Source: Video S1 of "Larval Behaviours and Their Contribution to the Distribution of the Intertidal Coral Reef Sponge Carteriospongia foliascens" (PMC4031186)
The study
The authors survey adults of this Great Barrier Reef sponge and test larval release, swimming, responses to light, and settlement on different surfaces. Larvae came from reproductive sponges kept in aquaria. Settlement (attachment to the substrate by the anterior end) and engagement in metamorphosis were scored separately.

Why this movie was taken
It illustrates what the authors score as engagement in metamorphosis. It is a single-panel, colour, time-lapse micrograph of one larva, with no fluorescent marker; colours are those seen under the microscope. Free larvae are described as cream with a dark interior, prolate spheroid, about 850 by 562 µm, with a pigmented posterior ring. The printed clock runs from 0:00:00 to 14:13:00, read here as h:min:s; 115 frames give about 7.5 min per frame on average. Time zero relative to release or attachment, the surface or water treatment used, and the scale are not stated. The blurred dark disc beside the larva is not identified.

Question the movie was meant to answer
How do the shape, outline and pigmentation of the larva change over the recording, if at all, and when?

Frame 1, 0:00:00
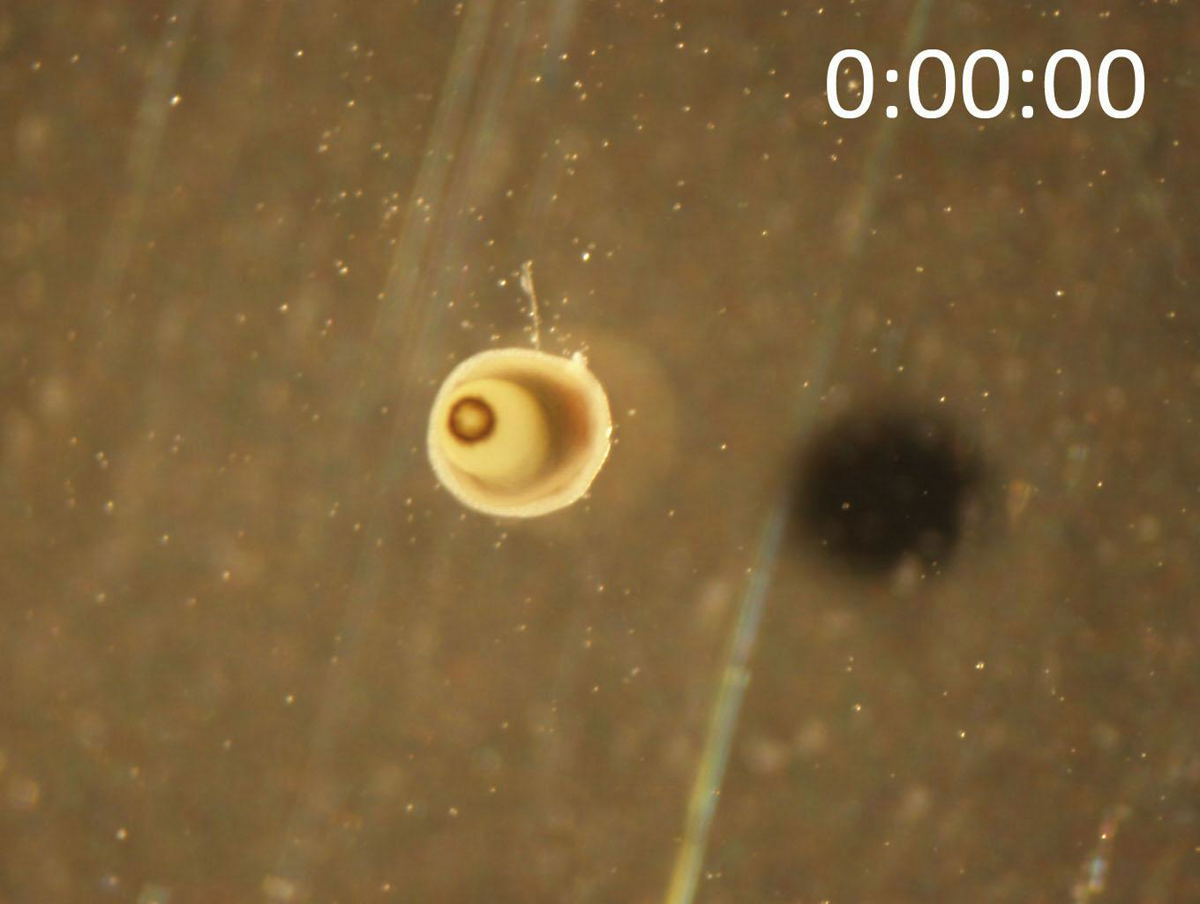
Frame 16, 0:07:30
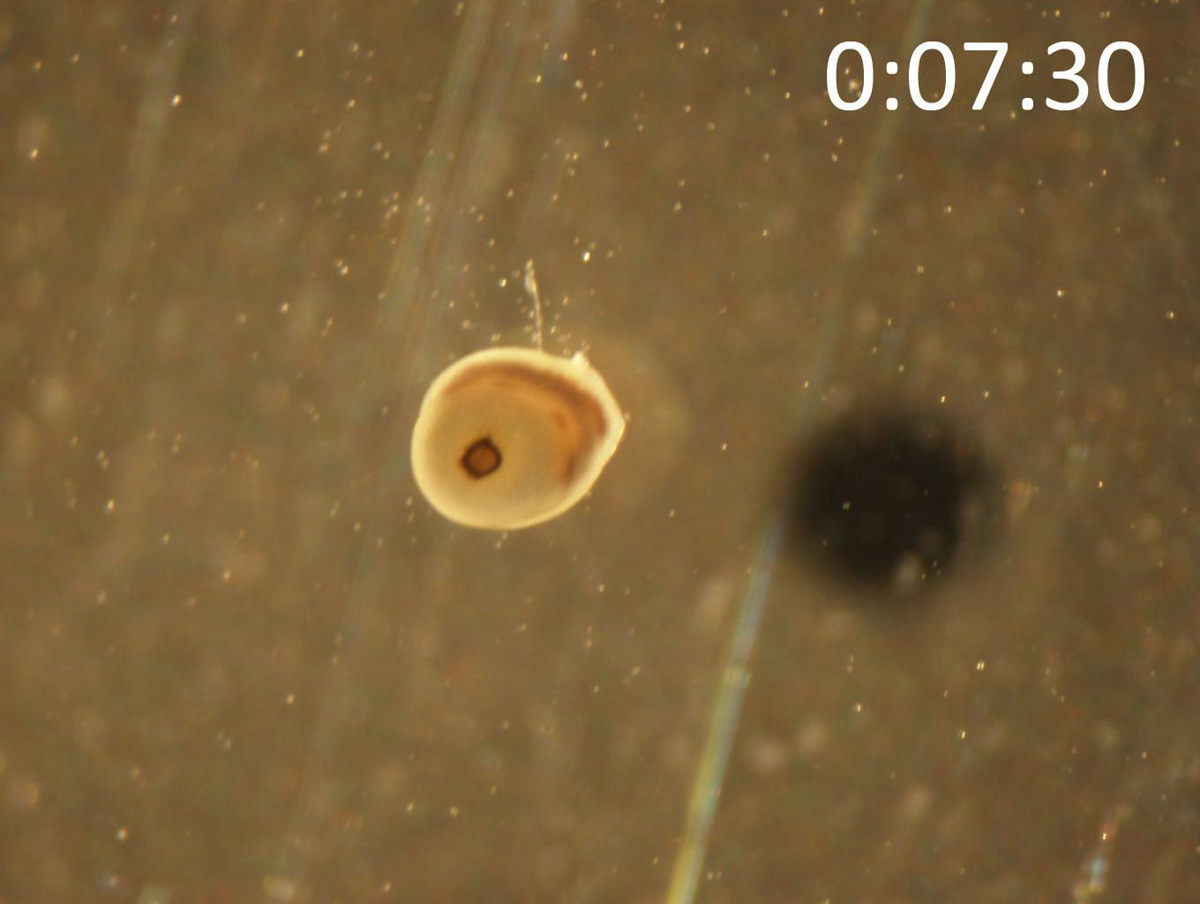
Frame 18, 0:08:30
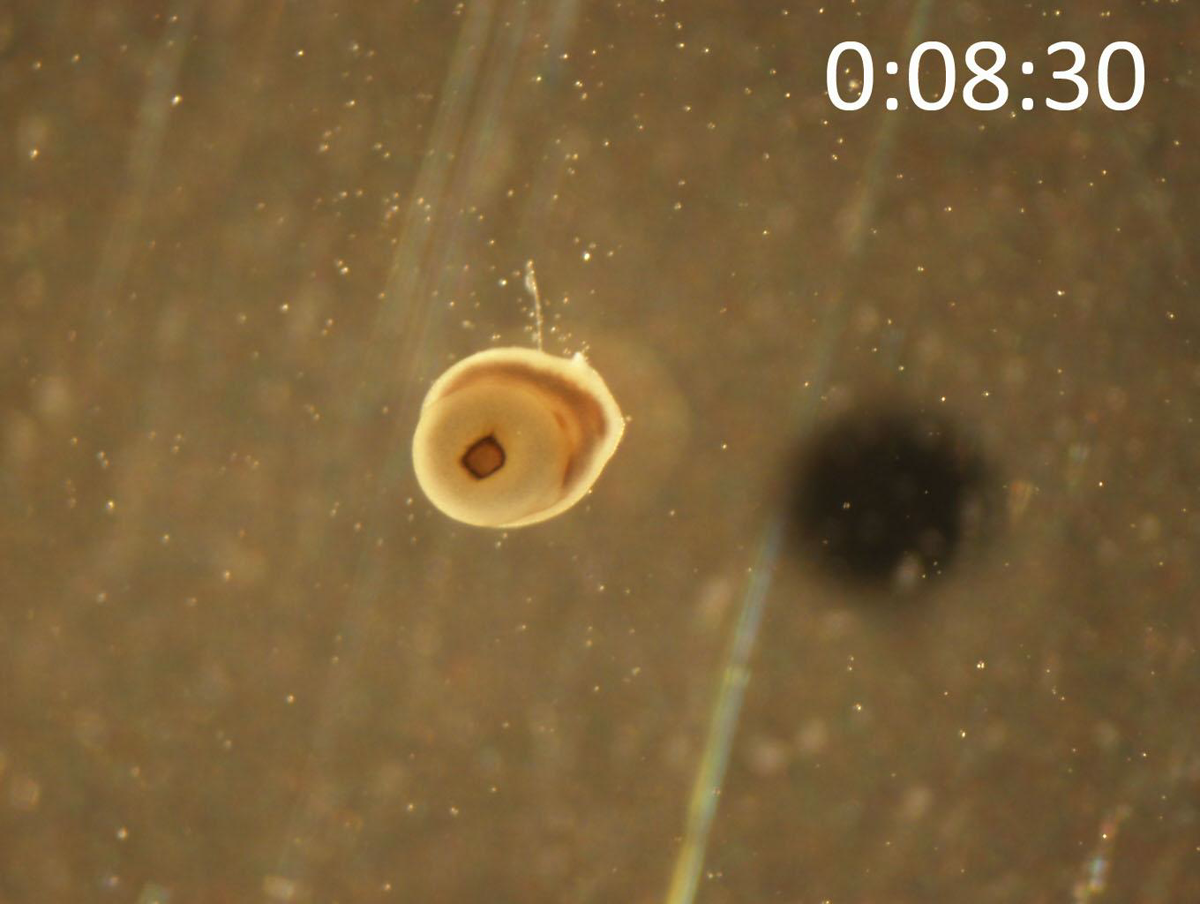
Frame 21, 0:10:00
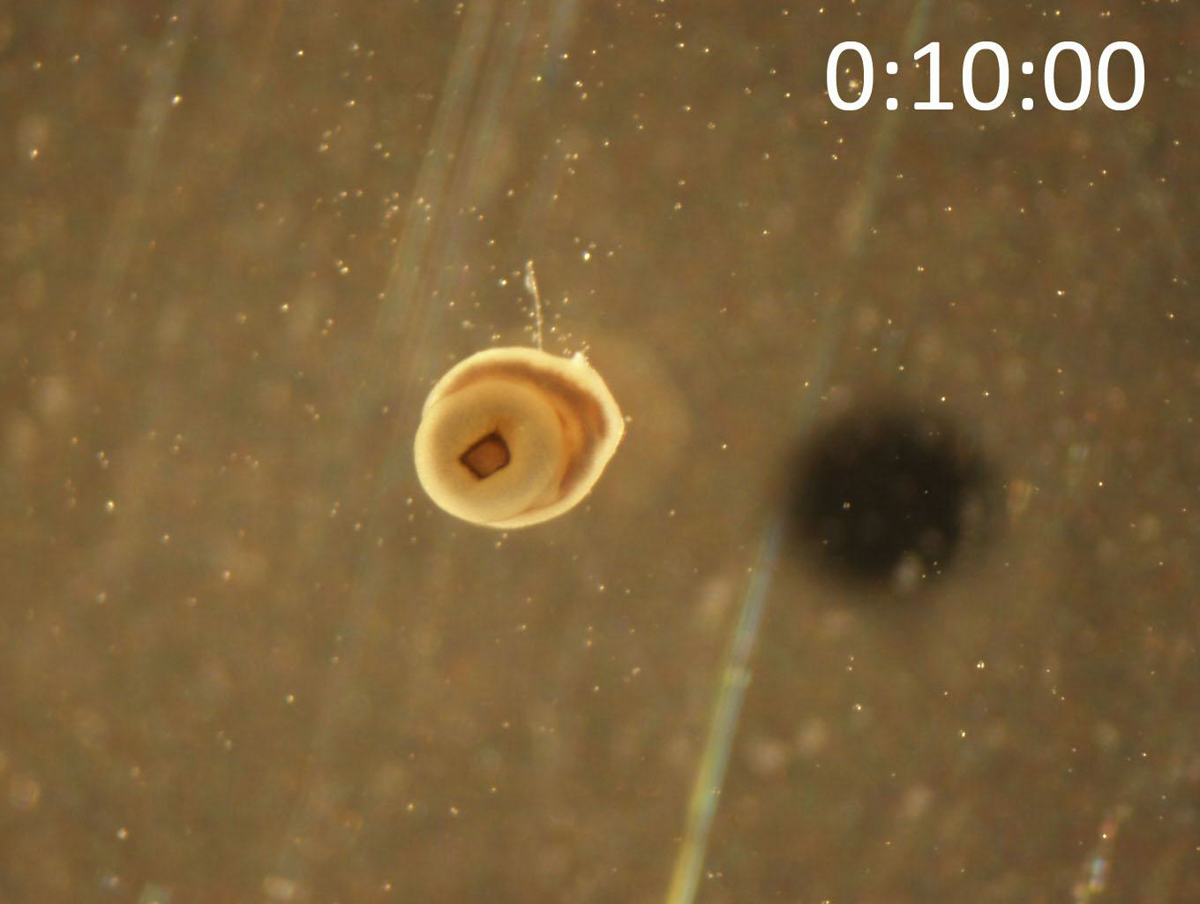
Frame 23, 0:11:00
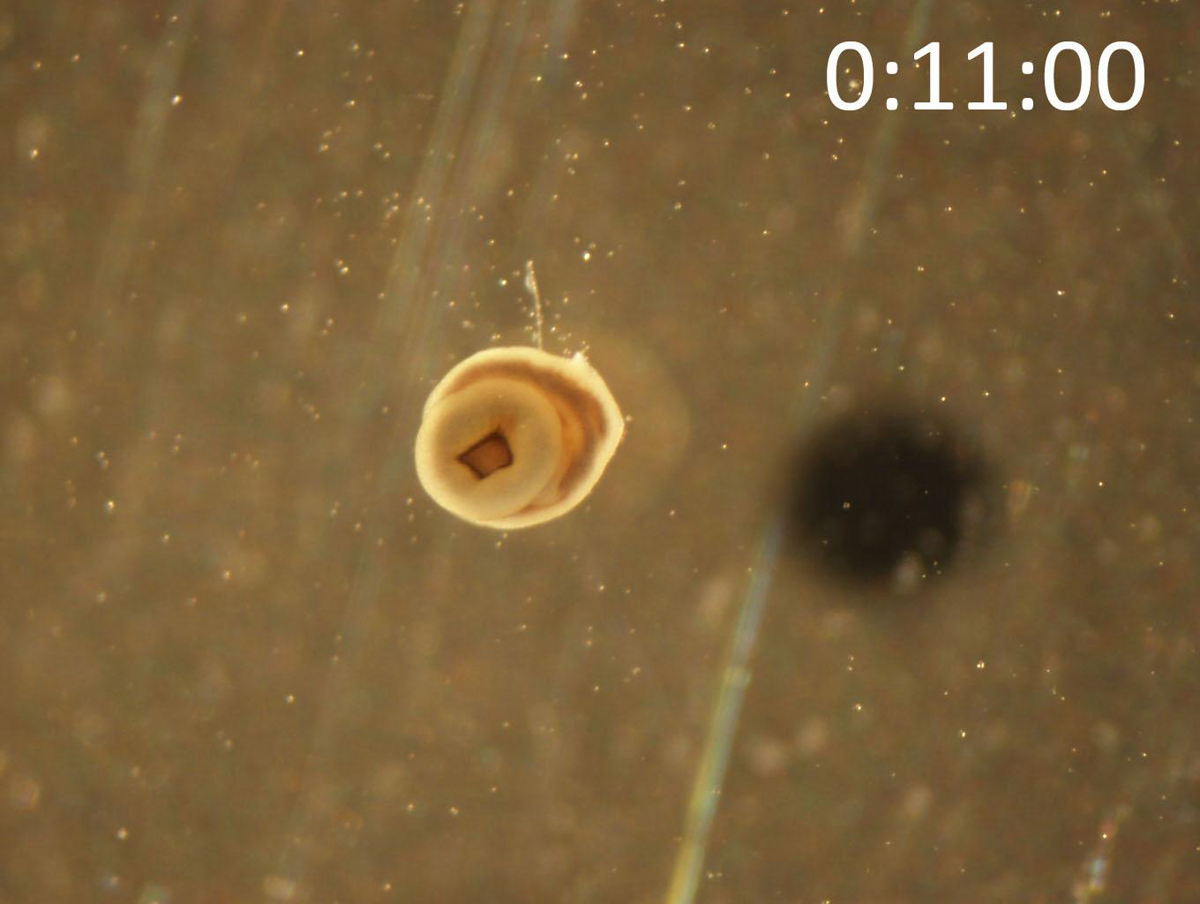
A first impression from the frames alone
The pigment ring constricts, then reopens to about its starting size as a sharp-cornered polygon, without breaking. Seen: the round ring shrinks and turns angular by about 0:06:30. It then widens over the next few minutes into a diamond, a skewed rectangle and a kite, while its dark border stays closed and the attached base stays still. Established: sponge larvae lack muscles and nerves, but their cell layers can contract. Inference: the ring cells may be a mechanically linked group that first contracts, then is pulled open by the surrounding layer at a few points. Passive recoil or tilt of the sinking cap are alternatives. The background reports the ring only as larval pigmentation, not as a structure that deforms at metamorphosis.

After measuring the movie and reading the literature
Sponge larva's tail ring shrinks, reopens as polygon
In the one settling sponge larva filmed, the dark ring at the rear end shrank to about half its area in seven minutes while the skin inside it turned from cream to brown, then widened again in under four minutes as a sharp-cornered opening whose corners became folds as the rear end collapsed.

What could not be tested comes first: depth, cell identity and force. There is one larva, one event and no second movie, so everything below concerns 1 of 1.

The first reader's description holds. At 30 s steps, the dark ring at the posterior pole narrows from 1133 to 621 square pixels by clock 0:07:00, then widens to 1117 by 0:10:30; perimeter goes 119, 89, 124 pixels. Two other edge definitions give the same course, with recovery to 91-92%. Drift is half a pixel at most. The widened shape has corners: circularity falls from 1.00 to 0.91.

Tilt alone does not explain the narrowing. A tilted ring shortens along one axis; this one stays nearly round while losing 45% of its area.

The first reader missed the disc inside the ring. It starts cream, like the cap, turns brown between frames 8 and 14, before reopening, and does not turn back. The cap darkens too, but less: the centre-to-cap red ratio falls from 0.96 to 0.70 and recovers only to 0.80. So the opening is not simply the starting ring restored. From frame 25 pale lobes bulge across it and clefts run out from its corners.

Two claims in my first report did not survive. Loss of ring pigment depends on the baseline: -36% by one measure, -5% by another, and absolute darkness rises. The idea that puckers during narrowing set the later folds also fails: frames 5-9 match the folds poorly, and the later match is not a usable test because a round ring at frame 1 passes it as well.

The source paper gives the likely reading. Its Figure S4 legend says invagination occurs at the pigmented posterior ring, which disappears as the posterior half flattens. I take the narrowing as the closing rim and the polygon as the mouth of that invagination, at about 65%. The first reader's linked ring, contracting and then pulled open, remains possible at about 35%; the two overlap, and nothing here shows which cells pull. Tearing or dispersal of the disc is open too.

The general event is therefore in the paper. Its two phases, timing and shape were not found in the passages read or in the figures viewed (1, 7, 8); Figure S4 itself could not be opened. Calcareous sponges show a temporary pore during a ten-minute invagination at the opposite pole, and Amphimedon resorbs its ring while flattening. Side or confocal views of several larvae through this stage would separate pit from hole.

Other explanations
The percentages are separate judgements; (c), (d) and the pit reading can overlap.

(a) Tilt of the cap alone, about 7%. For: the ring centre moves about 38 px. Against: both axes shrink together (aspect 1.06 or less while area falls 45%).

(b) Magnification or focus, about 2%. Against: steady drift and mostly steady debris sharpness; the cap around the ring looks wider, not smaller (by eye).

(c) First reader's version: one linked ring contracts and the same ring is pulled open at a few points, about 35% (raised from 25%). For: perimeter returns to 104%, nearly closed border, and total optical density around the ring changes only 5% between frames 1 and 22. Against: the centre does not return to cream; corners run on into folds, which collapse alone could make. Point pulling is untested.

(d) Passive recoil, about 15%. For: size returns. Against: neither round shape nor cream colour returns. Partial recoil is not excluded.

(e) The pale disc tears, disperses or is shed, exposing the brown interior, about 15-20%. For: a brown area is uncovered. Against: darkening is gradual over frames 8-14, with no flap or debris seen. Dispersal of cells inward would look the same.

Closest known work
NEAREST: PMC4031186 (opened), same species, same movie: invagination at the ring, then disappearance and flattening. Left as new: the time course, near-full reopening, polygon, and the colour switch before reopening, in 1 larva.

PMC12492467 (opened), calcareous sponges: the ciliated pole invaginates in about 10 min, leaving a temporary pore that then closes. Same: a fast transient opening. Differs: another class, the anterior pole, no pigment ring, closure by granular cells.

PMC5118744 (opened), Amphimedon: flattening and pigment ring resorption are criteria of metamorphosis. Differs: no constriction or reopening in the passages read.

PMC4021757 (opened), Amphimedon: anterior attachment and flattening; no ring deformation in the passages read.

PMC13713027 (opened), Amphimedon: photographs and a video of the first hour, ring labelled. Only the legend was read; the images could show something similar.

PMC2000352 (opened): embryonic pigment cells gather to a spot and spread into a ring; embryo only.

PMC3266265 (opened), PMC3447736 (opened), PMC4782300 (opened, a check, no keyword match): nothing on ring deformation in what was read. PMC10332607: seen in search results only, not opened.

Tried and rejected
Fold prediction, came out against: the outer pattern at frames 5-9 matches the final folds poorly (best correlation 0.06-0.35; 56-83% of equally wide angle windows do as well). From frame 13 the best correlation with frames 23 and 30 is 0.78-0.98, but the test cannot go below 14%, and frame 1, with a round ring, also reaches that floor (0.62-0.69), so it does not discriminate. The unrotated correlation with frame 23 in a check is -0.06 at frame 8, 0.39 at frame 12, 0.71 at frame 14 and 0.85 at frame 16; my first report gave 'frame 15, 0.7 or better'. The four frame-6 marks also sit about 22 degrees from the final clefts, as chance would give (reasoned).

Ring pigment loss: baseline-dependent, withdrawn. Pure tilt rejected by aspect ratio. Drift and focus checked. Matching the centre's brown to the side crescent failed because the patch fell on the pale margin. The strictest threshold failed after frame 19.

Literature: nine searches found no paper on ring narrowing and reopening; subscription papers on sponge metamorphosis were out of reach.

